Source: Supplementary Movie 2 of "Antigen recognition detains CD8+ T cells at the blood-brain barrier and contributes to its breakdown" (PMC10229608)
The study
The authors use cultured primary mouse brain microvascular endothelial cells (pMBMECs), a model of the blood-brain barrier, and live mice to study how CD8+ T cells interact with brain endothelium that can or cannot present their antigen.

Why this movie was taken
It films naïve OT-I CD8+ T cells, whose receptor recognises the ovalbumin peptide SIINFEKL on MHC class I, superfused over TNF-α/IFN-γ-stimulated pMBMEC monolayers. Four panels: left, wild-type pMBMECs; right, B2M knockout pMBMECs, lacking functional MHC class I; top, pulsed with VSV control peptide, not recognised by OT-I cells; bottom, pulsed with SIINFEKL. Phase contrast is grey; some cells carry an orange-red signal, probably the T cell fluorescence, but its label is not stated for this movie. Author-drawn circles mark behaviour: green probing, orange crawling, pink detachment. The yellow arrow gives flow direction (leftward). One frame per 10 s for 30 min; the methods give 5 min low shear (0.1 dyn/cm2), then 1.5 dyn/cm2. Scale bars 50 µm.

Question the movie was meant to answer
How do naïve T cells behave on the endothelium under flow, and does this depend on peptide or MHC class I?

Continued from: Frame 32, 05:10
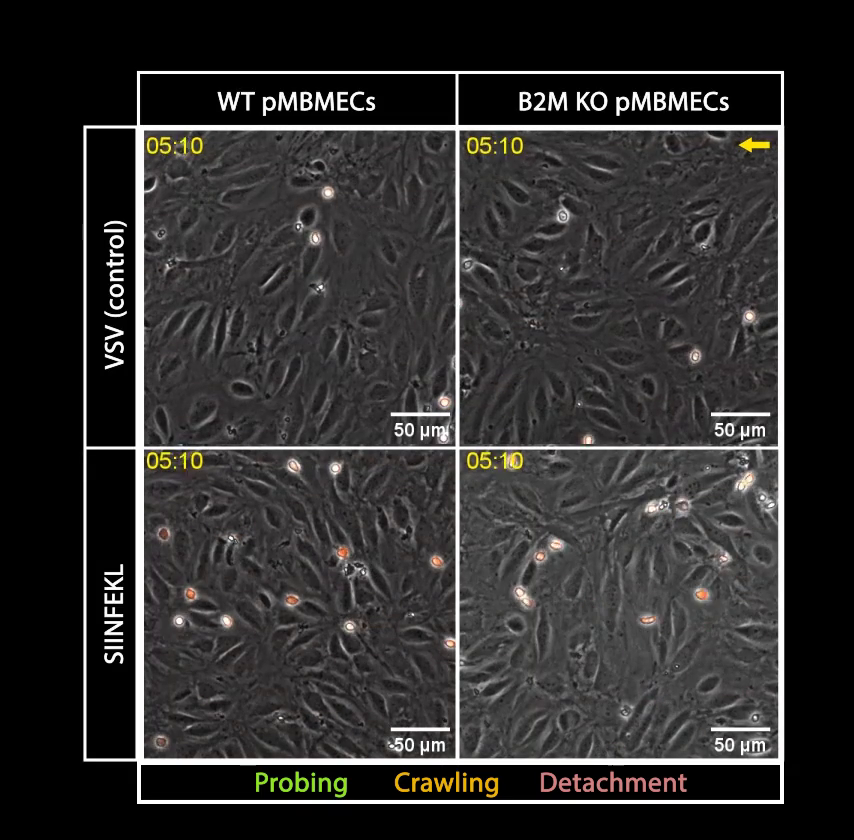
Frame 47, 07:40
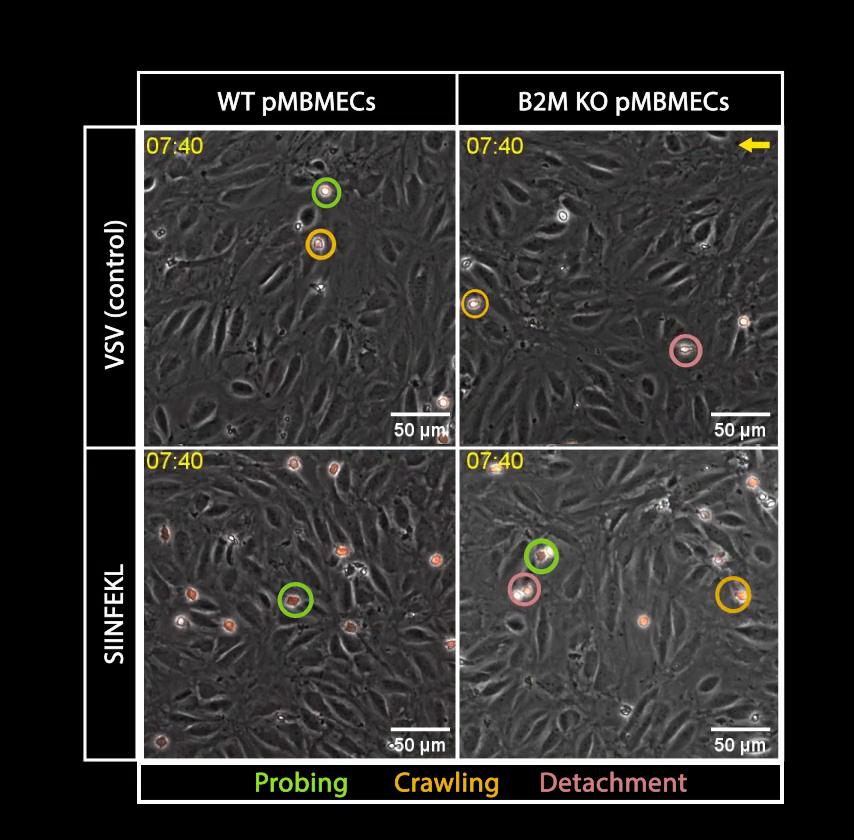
The surviving T cells now split by motility, giving the first hint of an antigen effect. On SIINFEKL-pulsed wild-type endothelium, all dozen stay within about 5 µm despite flow, several dimming in phase as they flatten; the circled one probes in place. T-cell receptor engagement could be delivering a stop signal, though other strong adhesion could look the same.

On SIINFEKL-pulsed B2M knockout endothelium, the cell marked crawling travels steadily about 30 µm upstream, roughly 12 µm/min, supporting my earlier suspicion of active migration. An unmarked cell goes about 20 µm upstream, while an elongated one rounds up and stalls. Retention is incomplete there: one bright cell is lost by 05:30, and a touching pair near the upstream corner is reduced to one by 06:30. A knockout VSV cell also crawls upstream into view, so this motility needs neither cognate peptide nor endothelial MHC class I.

A wild-type VSV cell probes too, so probing alone does not prove recognition. The cells marked for detachment are still attached, so that mark apparently anticipates their fate.

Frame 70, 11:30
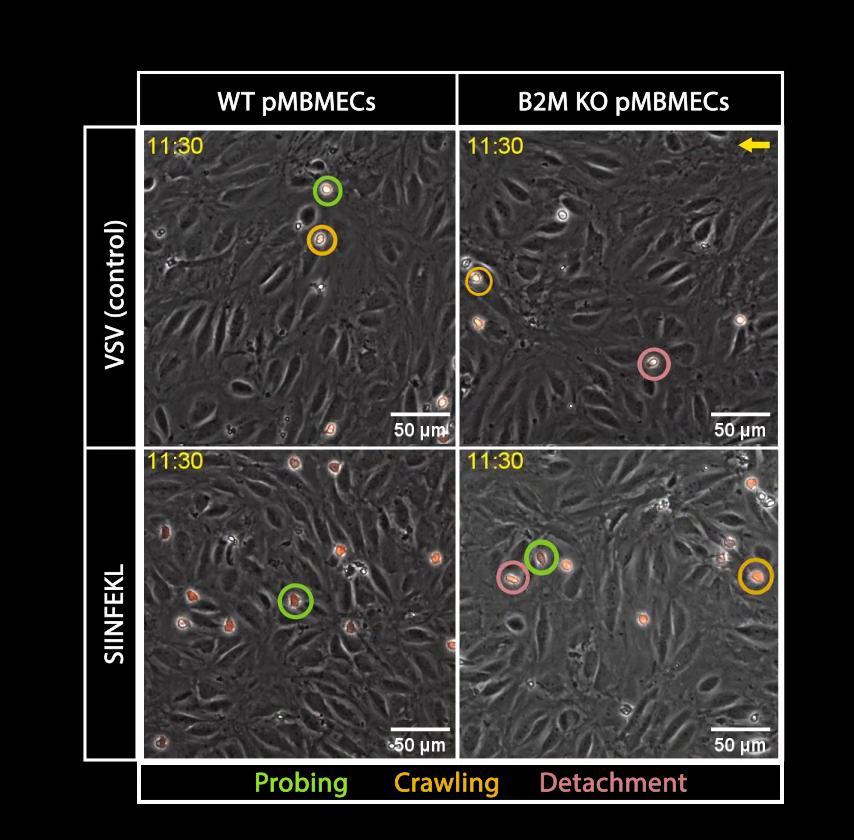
The T cells' motility now diverges further, strengthening the hint of an antigen-dependent stop. On SIINFEKL-pulsed wild-type endothelium all dozen cells stay attached and within a few micrometres for nearly four minutes, several flattened and changing outline, as expected if TCR engagement reinforces integrin adhesion. That mechanism is inferred, not seen.

On SIINFEKL-pulsed B2M knockout endothelium, the cell marked crawling covers about 20 µm upstream and across the flow, slowing to about 5 µm/min. Another elongates and travels about 34 µm, upstream and across flow in similar measure, and a third leaves its contact with the probing cell to move about 15 µm upstream. The cell marked for detachment moves about 16 µm downstream and across flow, while its bright companion separates and disappears by 10:10; another slides out downstream.

T cells without cognate peptide crawl too. On knockout VSV endothelium, one enters against the flow, the marked crawler advances upstream and then turns back downstream, and the cell marked for detachment shifts about 29 µm, mainly downstream, still attached. On wild-type VSV endothelium, an unmarked cell enters from about 09:40 and crawls about 16 µm upstream and across flow. Yet a knockout SIINFEKL cell and a wild-type VSV cell also probe in place, so stopping alone is not antigen-specific; the near-uniform arrest is what stands out.

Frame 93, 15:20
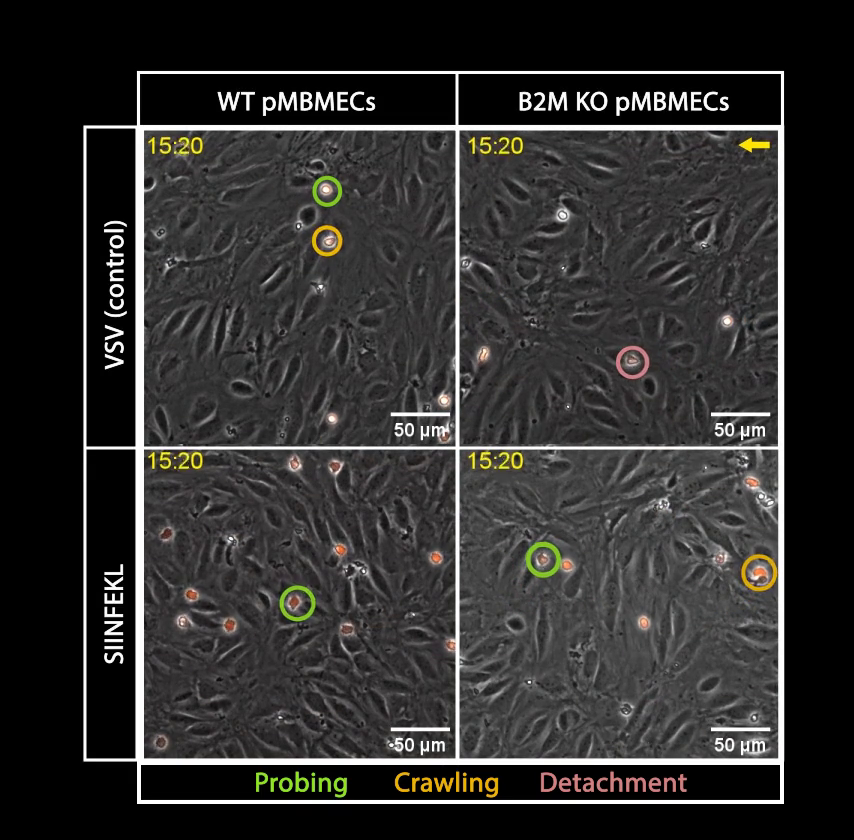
The T cells now differ mainly in whether adhesion is maintained. On SIINFEKL-pulsed B2M knockout endothelium, the cell marked for detachment rounds up from about 12:30 to 13:10, turns irregular again, moves about 16 µm downstream and across flow in all, and is gone between 14:00 and 14:10. A shifting contact probably lost integrin bonds until drag won, although the contact itself is not imaged. The elongated unmarked cell moves about 34 µm further upstream and across flow and meets the circled crawler, which itself barely advances, so the late crescent outline is probably two abutting cells.

All dozen T cells on SIINFEKL-pulsed wild-type endothelium stay put, consistent with TCR-reinforced adhesion. Yet about five knockout SIINFEKL cells also hardly move, so the motility contrast I stressed is weaker here.

Without cognate peptide, movement continues. On knockout VSV endothelium, the marked crawler leaves across the downstream edge, another elongates and crawls about 25 µm mostly across flow, and the marked detachment cell shifts about 18 µm downstream, changing shape while still attached. A round, phase-bright cell there creeps about 11 µm downstream, probably slipping on a small contact. The wild-type VSV crawler advances only about 6 µm upstream, the recent arrival rounds up and stops, and the prober stays.

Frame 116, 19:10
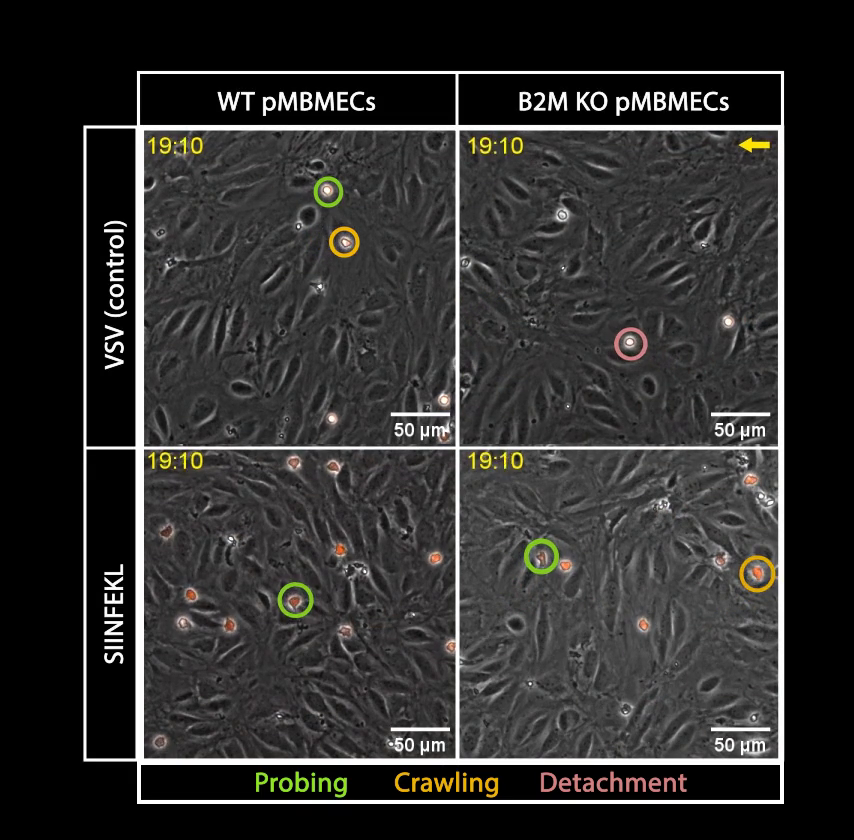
On knockout VSV endothelium, the T cell marked for detachment crawls actively and then rounds up without letting go. It moves about 16 µm, mainly across flow, then turns a few micrometres back upstream, which drag cannot cause. By 18:30 it is round and phase-bright, probably with a smaller contact, yet it remains attached. Its earlier downstream shift may therefore have been crawling too, not just slippage. The knockout SIINFEKL cell also rounded up, but a minute before it was lost and only for a time, so shape alone does not yet tell which cell will release. Another knockout VSV cell moves downstream and across flow to the edge and is out of view by 19:10.

The crawler on wild-type VSV endothelium quickens, covering about 15 µm upstream, while its probing neighbour stays and an unmarked round cell holds still.

All dozen T cells on SIINFEKL-pulsed wild-type endothelium hold again, still consistent with TCR-reinforced adhesion. The knockout SIINFEKL cells barely travel either, though the prober elongates in place, so immobility alone does not indicate recognition. The crescent-shaped knockout crawler becomes compact, leaving my two-cell reading unresolved.

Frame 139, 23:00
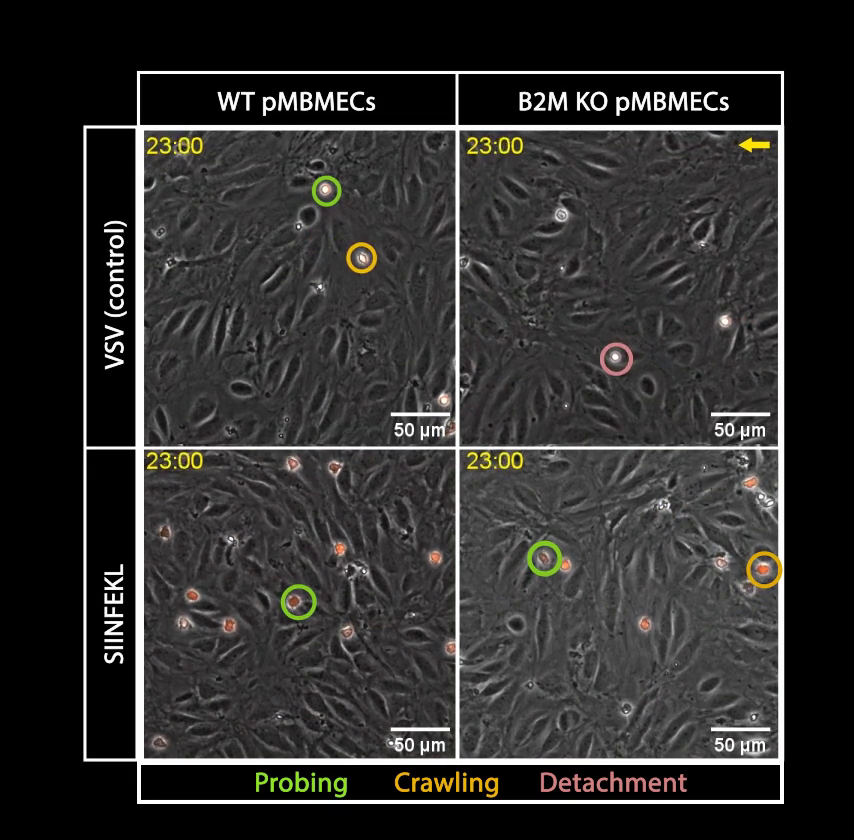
Without cognate peptide, one round T cell now loses its hold while another stays attached and keeps moving, so a round shape may go with weak contact but does not fix the outcome. On wild-type VSV endothelium, the unmarked cell that has been round and still since about 14:00 slips about 18 µm downstream from about 20:10; at 20:30 its fluorescence is offset from its body, as expected of a cell moving between exposures. It pauses briefly and is gone by 21:00, probably because a small contact yielded to drag, briefly re-formed and failed again. The knockout VSV cell marked for detachment is also compact and phase-bright, yet it travels about 17 µm downstream and across flow in small steps without letting go, probably on a small, renewing contact that allows slow crawling or slipping.

The wild-type VSV crawler hesitates, advancing about 6 µm by 21:40 while alternating between round and angular outlines, then covers about 13 µm upstream and across flow by 23:00, as expected of repolarisation followed by active migration. Its prober stays.

All dozen wild-type SIINFEKL cells remain in place, still consistent with TCR-reinforced adhesion. Knockout SIINFEKL cells also mostly hold; their crawler moves only about 6 µm upstream. A dim body now appears beside it, probably the cell that met it earlier.

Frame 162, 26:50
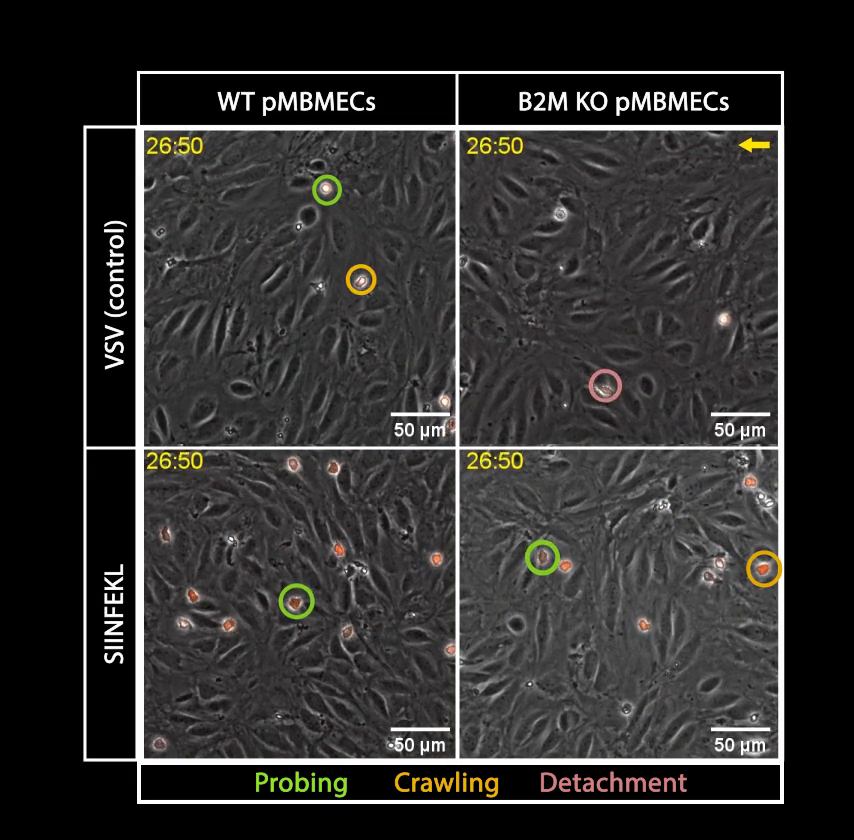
T cells without cognate antigen can still repolarise and crawl under shear. On knockout VSV endothelium, the compact cell marked for detachment flattens and turns irregular from about 24:20, then moves faster, about 24 µm across flow in all. It drifts downstream until about 25:30, then turns some 8 µm back upstream. Drag cannot explain that reversal, so slipping is less likely than active crawling on renewed integrin contacts, and no release is visible yet.

The wild-type VSV crawler also changes shape and travels about 19 µm almost straight across flow, pausing after 26:10. A bright cell appears nearby at 24:20 and is gone ten seconds later, a late contact too brief to become firm arrest.

On SIINFEKL-pulsed knockout endothelium, the dim body has probably moved about 30 µm downstream to meet another T cell, supporting my two-cell reading; the circled crawler stalls. All dozen wild-type SIINFEKL cells keep their sites, some reshaping in place, consistent with TCR-reinforced arrest.

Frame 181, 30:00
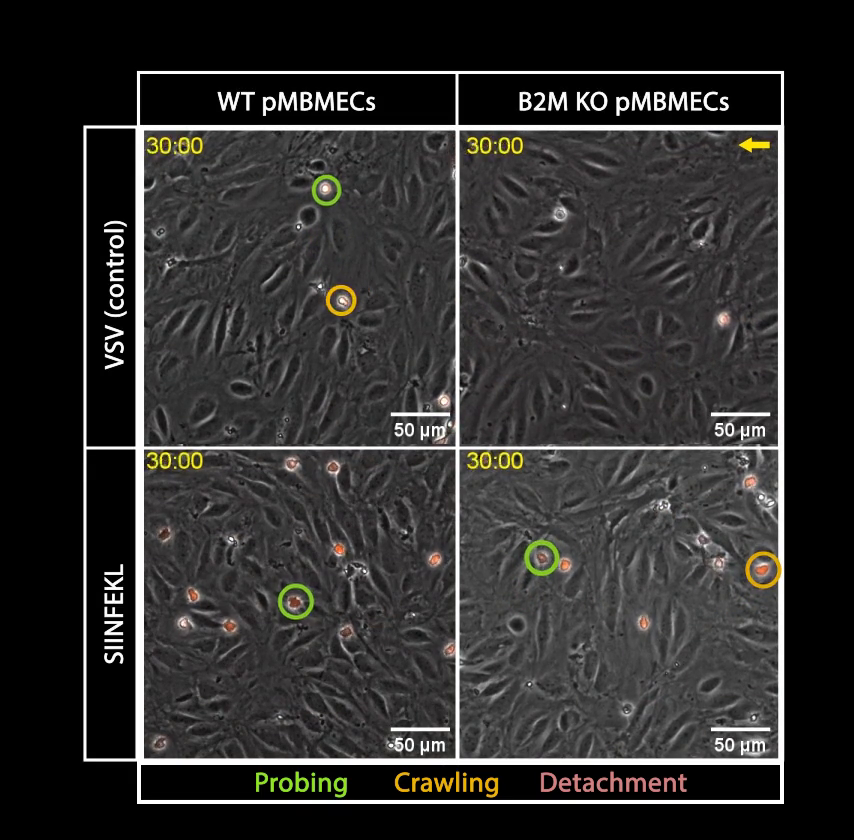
Adhesion without cognate peptide finally fails for the marked T cell on knockout VSV endothelium. It edges about 6 µm upstream by 27:20 and is still irregular rather than round at 27:30. By 27:40 its site is empty, and a faint blurred streak just downstream is probably the cell being carried off. Drag thus broke its bonds, probably integrin-based, within about ten seconds and apparently from a spread shape, perhaps while it renewed them; the flattening and active crawling I stressed did not secure it. Rounding within those seconds could have been missed.

The wild-type VSV crawler changes outline repeatedly and moves about 25 µm across flow and downstream, mostly between 27:50 and 29:00, then slows; its prober stays. On SIINFEKL-pulsed knockout endothelium, one of the touching pair, probably the same dim cell, moves off across flow by about 30 µm, so contact was transient; the prober and circled crawler stay.

All dozen wild-type SIINFEKL cells keep their sites to the end. Such uniform arrest fits TCR reinforcement, but knockout cells can also stop, and uneven recruitment limits comparison of numbers.

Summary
Naïve T cells touch the inflamed endothelium, arrest through adhesion bonds (probably integrin–ICAM-1/VCAM-1), then probe, crawl or let go under drag. From 00:00 to about 04:50, at presumed low shear, most contacts in all four chambers were transient. A smaller pool stayed and some cells flattened, even on B2M knockout endothelium, so capture did not need endothelial MHC class I.

Between 04:50 and 05:00, shear probably rose: loosely attached cells vanished together, while firmly attached ones remained. Fates then diverged. On SIINFEKL-pulsed wild-type endothelium, twelve T cells kept their sites within about 5 µm to 30:00, reshaping in place. On SIINFEKL-pulsed knockout endothelium, some crawled upstream early and about twelve fell to seven, including the marked cell lost between 14:00 and 14:10; most survivors were stationary late on, but one dim cell kept moving. On wild-type VSV endothelium, one marked cell probed throughout, another crawled, increasingly across flow, and an unmarked cell crawled in, rounded up, slipped downstream and was lost by 21:00. On knockout VSV endothelium, crawlers left the field and the cell marked for detachment moved for over 20 min before release between 27:30 and 27:40, leaving one, which had itself crept about 20 µm downstream.

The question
The movie answers this partly. It clearly shows that naïve T cells can arrest, probe and crawl without cognate peptide or endothelial MHC class I (07:40–30:00). It also suggests that recognition stabilises arrest: only SIINFEKL-pulsed wild-type endothelium kept its whole post-shear population in place, as 15:20 and 30:00 show, whereas the other conditions included crawling or loss. A T-cell receptor stop signal fits this, but receptor signalling was not imaged; other work describes naïve T cells changing migration on antigen over hours and effector cells within minutes (PMC5821889), so arrest this early could also be adhesion alone. Probing on knockout and VSV endothelium shows that immobility alone is not recognition. With one field per condition, few cells and uneven recruitment, the size of the peptide or MHC class I effect cannot be judged.

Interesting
First, SIINFEKL-pulsed knockout endothelium held about seven T cells at 30:00, several flattened and nearly stationary, against one on knockout VSV. Leftover peptide loaded onto the T cells' own MHC class I might stimulate them, though uneven delivery is as likely. Confidence is low. Replicate fields, extra washing and B2M-deficient OT-I cells would test this, with calcium imaging.

Second, T cells crawled upstream without endothelial MHC class I, most clearly one covering about 30 µm by 07:40, and without cognate peptide. Probably one dim cell went upstream, met the circled crawler, and later returned downstream and across flow. CD4+ T cells on other endothelium also crawl upstream first and then randomly, and blocking LFA-1–ICAM-1 abolishes the upstream phase (PMC6527389). Active motility is near certain here; the integrin is my guess. Blocking LFA-1, α4 integrins or ICAM-1 after arrest would separate contributions.

Third, shape did not predict release. The marked knockout VSV cell rounded, flattened, reversed direction and let go while still spread, whereas the wild-type VSV cell slipped off after more than six minutes round and still. Release may occur when old contacts fail before new ones form. Confidence in the losses is high, in the mechanism low. Faster imaging of the contact footprint with stepped shear would test it.

